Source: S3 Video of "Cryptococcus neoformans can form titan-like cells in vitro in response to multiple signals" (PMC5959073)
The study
The authors grow the encapsulated yeast Cryptococcus neoformans in culture and test how medium, serum, CO2, cell density, inhibitors and mutations affect cell and capsule size.

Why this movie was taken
It is one of the live recordings of yeast in the authors' test medium, TCM (5% Sabouraud, 5% fetal calf serum, MOPS buffer at pH 7.3, 15 µM sodium azide), and was chosen to look at the inside of the cells. Cells were inoculated at 10,000 per mL in a 96-well plate and kept at 37°C with 5% CO2 under the microscope (20x objective). The strain is not stated for this video; most experiments used wild-type H99. Single panel, greyscale transmitted light, with no fluorescent marker described; the capsule is not stained. One picture every 3 min; the printed clock runs from 450 to 900 min and counts total time in TCM, so the cells had already been in the medium for 7 h 30 min at the start. Scale bar 10 µm.

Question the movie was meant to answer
What, if anything, changes in the cells and in their visible internal contents over these hours in TCM?

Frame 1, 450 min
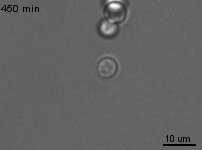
Cryptococcus neoformans is a round, budding yeast whose chitin- and glucan-rich wall encloses a cytoplasm with nucleus, mitochondria, vacuoles and lipid droplets. Outside the wall lies a polysaccharide capsule, mostly glucuronoxylomannan, which is highly hydrated and so nearly invisible here without stain. In rich medium the yeast usually grows to about 4–7 µm and then divides by budding. In host tissue, and in some culture conditions, part of the population instead keeps enlarging without dividing. In other work these "titan" cells exceed about 10 µm, become polyploid and often carry a large vacuole. TCM combines scarce nutrients, serum, 37°C, CO2, neutral pH and low azide, which partly inhibits respiration. The test is whether cells in it bud, arrest or enlarge, and how their contents reorganise.

After 7.5 h, the isolated cell is still of ordinary yeast size, about 6 µm across the body, with an intact round outline and no visible bud. Its interior is mildly granular, with a few darker patches that could be small vacuoles or other organelles; refraction alone cannot identify them. The neighbouring cells touch one another and are similar in size, but they sit at a different focus, so their contents are unreadable, and one frame cannot tell mother and daughter from chance contact.

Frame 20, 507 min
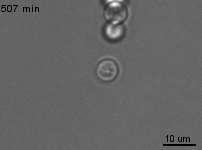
The isolated yeast is growing without dividing. Its body widens from about 6.1 to 6.8 µm while staying round, and no bud breaks the outline. A diameter gain of roughly 12% in 57 min implies about 40% more volume, although blur at the wall makes this approximate. Even expansion suggests that turgor is stretching a wall renewed over its whole surface, rather than at one bud site. This fits early enlargement but is still short of titan size, and a long unbudded phase before ordinary division remains possible.

Inside, the darker patches and bright grains rearrange and stand out more by the end, perhaps as vacuoles or granules move or accumulate. A slight focus change could also sharpen them, and no single large vacuole is evident. The nearest neighbour also looks somewhat larger and shifts around the cell it touches. That mobility suggests a loose contact, but does not exclude a mother–daughter pair.

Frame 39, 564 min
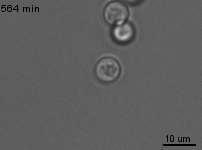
The isolated yeast keeps enlarging without dividing. Its body grows from about 6.9 to 7.7 µm and stays round and unbudded. This is roughly the earlier pace, with no sign of slowing. Since 450 min its volume has about doubled, allowing for blur at the wall. A dividing yeast would normally put much of that growth into a bud, so budding is at least delayed here and new wall is probably being added all round. The azide dose evidently leaves enough energy for growth, but the cell is still below titan size and its DNA content is unknown.

Its dark patches split, join and shift within minutes, then lie mostly in the centre with a paler rim around them. Moving vacuoles and other organelles, or rotation of the whole cell, could explain this. No single vacuole dominates. The touching neighbour also seems larger, at nearly 8 µm, though its focus changed. The cells around it shift position, which favours loose contact over an attached bud.

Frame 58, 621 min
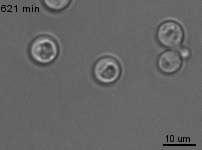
The isolated yeast is still enlarging without a bud, from about 7.7 to 8.3 µm, so whole-surface growth continues, perhaps slightly more slowly. Its scattered dark patches gather by 582 min into one central zone, split again into several at 597 min and then regather. By 618–621 min one off-centre, sharply edged zone dominates beside a bright grain. Small vacuoles that cluster, part and fuse would explain this, though refraction cannot prove it and a focus shift adds contrast. A free yeast that drifts in, between 8 and 9 µm wide, carries a similar dark zone, so the feature is not unique to one cell.

The larger neighbour, about 8 µm wide, is budding. As the pair turns at 606 min, a tapered neck is seen joining this cell to a bud only about 1 µm wide, which swells to 2–2.5 µm by 621 min. Such a small bud has probably only just emerged, so TCM does not block division in every cell. The smaller companion, about 7 µm, lies against the neck and has no bud of its own. The pair travels and pivots as a unit, so its cells are held together more firmly than loose contact would allow.

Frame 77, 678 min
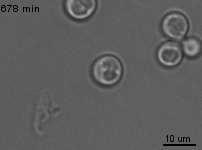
Two growth programmes now run side by side. The bud on the larger cell of the pair swells from about 2.5 to about 5 µm, fastest at first, while its tapered mother barely widens, staying just over 8 µm. Wall-building vesicles and new cytoplasm are probably being directed to the bud. Separation is not visible and nuclear division cannot be judged.

The isolated yeast puts its growth into its own body, from about 8.3 to 9.4 µm with no bud. The slight slowing suggested earlier has not lasted, and its volume is over three times that at 450 min. The pair's companion, also unbudded, widens from about 7.3 to 8 µm, so it too is probably growing over its whole surface.

Both cells of the pair gather their small dark patches into broad, sharply edged central zones, as merging or swelling vacuoles would. In the isolated yeast, however, the single zone ends as two lobes around a bright grain, so any fusion there is incomplete or the compartment is multilobed.

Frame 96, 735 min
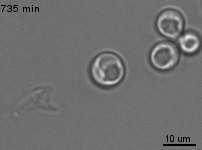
The cluster now shows budding and unbudded enlargement side by side. The tapered mother stays near 8.5 µm while her bud slows, reaching just under 6 µm, and the two are drawn out toward each other at their junction, as expected if her growth is exported to the bud. The unbudded companion keeps swelling, from about 8 to nearly 9 µm. That is close to the isolated yeast's pace, so it probably follows the same programme from a smaller starting size. The isolated yeast, still round and unbudded, widens from about 9.4 to 10.5 µm. It passes the usual 10 µm titan threshold at about 710 min, though its ploidy is unknown.

Its dark contents stay mostly in two parts: from about 693 min a rounded dark zone sits beside a paler crescent. They look like one large oval only briefly, at 717 min, and are two again by 720 min. Two vacuoles, or one multilobed vacuole, turning within the cell would explain this better than fusion followed at once by division. The bud gains a sharp dark centre from about 717 min, perhaps an inherited or newly enlarging vacuole, although focus adds contrast there.

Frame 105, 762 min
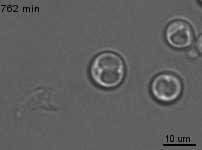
The likely mother now appears to start a second bud while the first daughter still lies against it. A bright speck about 1 µm wide emerges at their junction by 744 min and swells to nearly 3 µm by 762 min, while the mother widens only slightly, to about 8.8 µm. That is roughly 135 min after the first bud was first seen. In other work Cryptococcus preferentially reuses one bud site (PMC7957021), which probably explains the position, although the daughter could be the parent. A new bud suggests the first division cycle is complete.

The unbudded companion detaches within three minutes, so whatever held it was adhesion or a finished septum, not continuous cytoplasm. Alone, it swells from nearly 9 to about 9.5 µm, though focus may exaggerate this.

The isolated yeast, already past 10 µm, reaches about 11 µm, still unbudded: titan-sized, with unknown ploidy. Its dark zone resolves into two large lobes that press together, with a thin bright partition at 750 min, and persist. This favours two vacuoles, or one deeply constricted vacuole, over progressive fusion into one.

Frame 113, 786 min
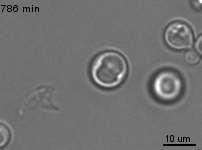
The isolated yeast continues to enlarge without a bud, from about 11 to 11.5 µm, while its pair of large vacuoles turns inside it. The partition between the lobes is sharp at 765–768 min. By 780–783 min the partition and the bright spots at its ends have swung together by nearly 30°, as one body would. At 786 min the line is lost and a bright grain appears within one lobe, yet the waist and its flanking spots remain. The likeliest reading is that the dividing membrane has tilted out of the edge-on view as the pair turns. Fusion is possible, but one frame cannot show it, and a merged vacuole should lose its waist and round up.

The second bud grows from nearly 3 to over 4 µm while its likely mother barely widens and tapers toward the junction, consistent with continued export of growth to the bud. The mother's dark zone breaks into smaller patches with bright grains by the end. The detached companion moves out of focus, so its growth cannot be judged.

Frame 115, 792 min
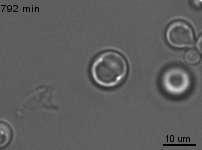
The likely mother remodels its vacuoles within minutes. The separate dark patches and bright grains seen inside it at 786 min give way by 789 min to one broad central zone with the grains displaced to its edge. By 792 min this zone nearly fills the cell. Rapid fusion or swelling of small vacuoles, pushing other contents against the wall, would explain this, although rotation or a focus shift could add to it. The earlier fragmentation was therefore transient. Its second bud stays attached at just over 4 µm, with too little time to measure growth.

The isolated yeast remains about 11.5 µm wide and unbudded. Its vacuole pair keeps the waist and flanking bright spots, and only a pale band at 789 min and a pale patch at 792 min, lying toward one lobe, stand where the sharp partition had been. The compartment has not rounded up, which fits two vacuoles with a tilted membrane between them better than a completed fusion. The detached companion is still out of focus.

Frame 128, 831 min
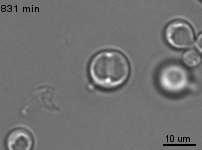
The isolated yeast now probably begins to bud after hours of unbudded enlargement. A small body appears faintly at its edge by 819 min and is about 1–1.5 µm wide by 831 min, still against the wall. The detached companion shows a similar, blurred projection from about 819–825 min. Adhering particles remain possible; sustained growth would settle it. In other work titan cells do bud and give daughters of ordinary yeast size (PMC5959062), so enlargement need not end division. The isolated cell has meanwhile widened from about 11.5 to over 12 µm.

Its two vacuoles remain separate: the sharp straight partition is back by 798 min. Between 810 and 825 min the partition and end spots turn together by more than 50°. The small body stays in one place while the last part of that turn is completed, so the vacuole pair is probably turning inside the cell rather than with it. The spots may be cytoplasm or lipid droplets wedged where the vacuoles meet.

The likely mother's second bud grows to about 5 µm, while the mother's vacuolar zone shrinks back, leaving a wider granular crescent of cytoplasm.

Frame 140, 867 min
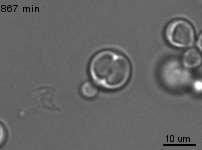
The isolated giant cell is budding: the small body at its edge swells steadily from about 1–1.5 µm to 4.5–5 µm in 36 min, which makes an adhering particle unlikely. The mother still widens, from about 12.4 to nearly 13 µm. In so large a cell that small step adds roughly as much volume as the whole bud, or more, so growth is probably shared between her own surface and the bud rather than fully redirected. The daughter is less than half its mother's diameter, closer to ordinary yeast size, and still attached. The detached companion's projection also grows and brightens into a rounded body, supporting a second bud, although defocus prevents reliable sizing.

The two large vacuoles persist in the budding giant. Their partition turns about 25° further by 849 min, swings back about 15° by 855 min and forward again by 864 min while the bud keeps its place, so the vacuole pair is turning inside the cell. At 867 min the partition blurs centrally, but such changes have reversed before. No vacuole is evident in its bud.

The other mother's second bud slows, staying just over 5 µm.

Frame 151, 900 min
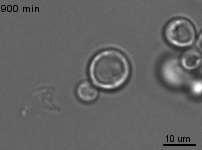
The giant yeast probably fuses its two large vacuoles while continuing to feed its bud. The partition, still visible at 873 min, breaks up at 876 min as the waist opens, and only a short, differently angled segment is left at 879 min. From 882 min one broad vacuolar zone remains, and by 900 min it is round and central, without the waist or its bright flanking spots. A single compartment that lasts about 18 min makes fusion convincing, as membrane tension would round a merged vacuole. In budding yeast, docked vacuoles fuse around the rim of their contact and take the enclosed membrane into the lumen (PMC6299085); the last segment might be such a remnant. However, the pair could instead have turned so that one vacuole lies over the other.

The mother stops widening at close to 13 µm while her bud grows from about 5 to just over 6 µm. The bud is now about half her diameter and still attached, so growth is now directed mainly into it. Faint dark patches in this bud may be small vacuoles. The other mother's second bud widens little, but its dark centre becomes distinct, probably an inherited or enlarging vacuole.

Over these hours in TCM, enlargement and budding therefore coexist, with vacuoles repeatedly remodelled; ploidy remains unknown.

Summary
*Cryptococcus* can put new wall and cytoplasm into its own body or into a bud, and in TCM cells did both. The isolated yeast grew over its whole surface without a bud at a nearly steady 1 µm per hour, from about 6 µm at 450 min to 8.3 µm at 621, 10 µm at about 710 and 12 µm by 816 min. Its small dark patches, probably vacuoles, gathered, split and regathered into one zone by 618–621 min. They then became two large lobes, whose partition turned by more than 100° and was lost only briefly at 786–792 min. A bud appeared at about 819 min and reached just over 6 µm by 900 min, while the mother reached nearly 13 µm and stopped widening at about 867 min. From 882 min one broad vacuolar zone replaced the pair, probably by fusion.

A neighbouring cell instead budded at about 8 µm by 606 min, then probably again at about 741–744 min, and widened only to about 9.5 µm by 900 min. Its unbudded companion enlarged from about 7 µm at 606 min to 9.5 µm at 762 min, detached at 738 min and later probably budded. Turgor and polarised secretion probably drive these two modes, but neither was measured.

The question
The movie answers this partly. It clearly shows that a cell can double in diameter, roughly an eightfold volume gain if spherical, while still unbudded (450, 621, 762, 816 min), and can then bud (819–900 min). It also clearly shows the contents changing from small scattered patches to large compartments filling much of the cell (450 versus 762 and 900 min). Calling these vacuoles is likely but unproven without a marker, and their final fusion is only probable. Capsule and ploidy cannot be judged. With few cells and no control in the same movie, it cannot show how common the response is or which part of TCM causes it. The paper's companion recordings support the contrast: in Sabouraud medium the yeasts bud repeatedly and mostly stay of ordinary size, while in a second TCM recording one cell enlarges from about 6 to 14 µm before budding and another buds earlier.

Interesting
First, vacuoles may supply much of the added volume. At 900 min the central zone spans roughly two-thirds to three-quarters of the mother's diameter, so perhaps 30–40% of her volume. Enlargement might thus partly be cheap, osmotic growth. Confidence is moderate. Test with a vacuolar membrane dye, 3D imaging, dry-mass measurement and vacuole-fusion mutants.

Second, neighbours start budding at very different sizes, about 8 µm versus 12 µm. The giant may have delayed its bud-start decision, perhaps while replicating DNA; in other work stressed *Cryptococcus* accumulates unbudded cells with doubled DNA, proposed as titan precursors (PMC8510536). The size difference is fairly certain; the cause is a guess. Test with live nuclear and cyclin reporters, followed by daughter ploidy.

Third, the giant's vacuole pair turns by more than 100° between 768 and 849 min, with its bright end spots, and the bud keeps its place from 819 min. Cytoskeletal forces could turn the pair, and the spots could be lipid droplets or wedged cytoplasm. Confidence is fairly high for rotation inside the cell and low for cause. Test with actin or microtubule inhibitors plus lipid and vacuolar dyes.

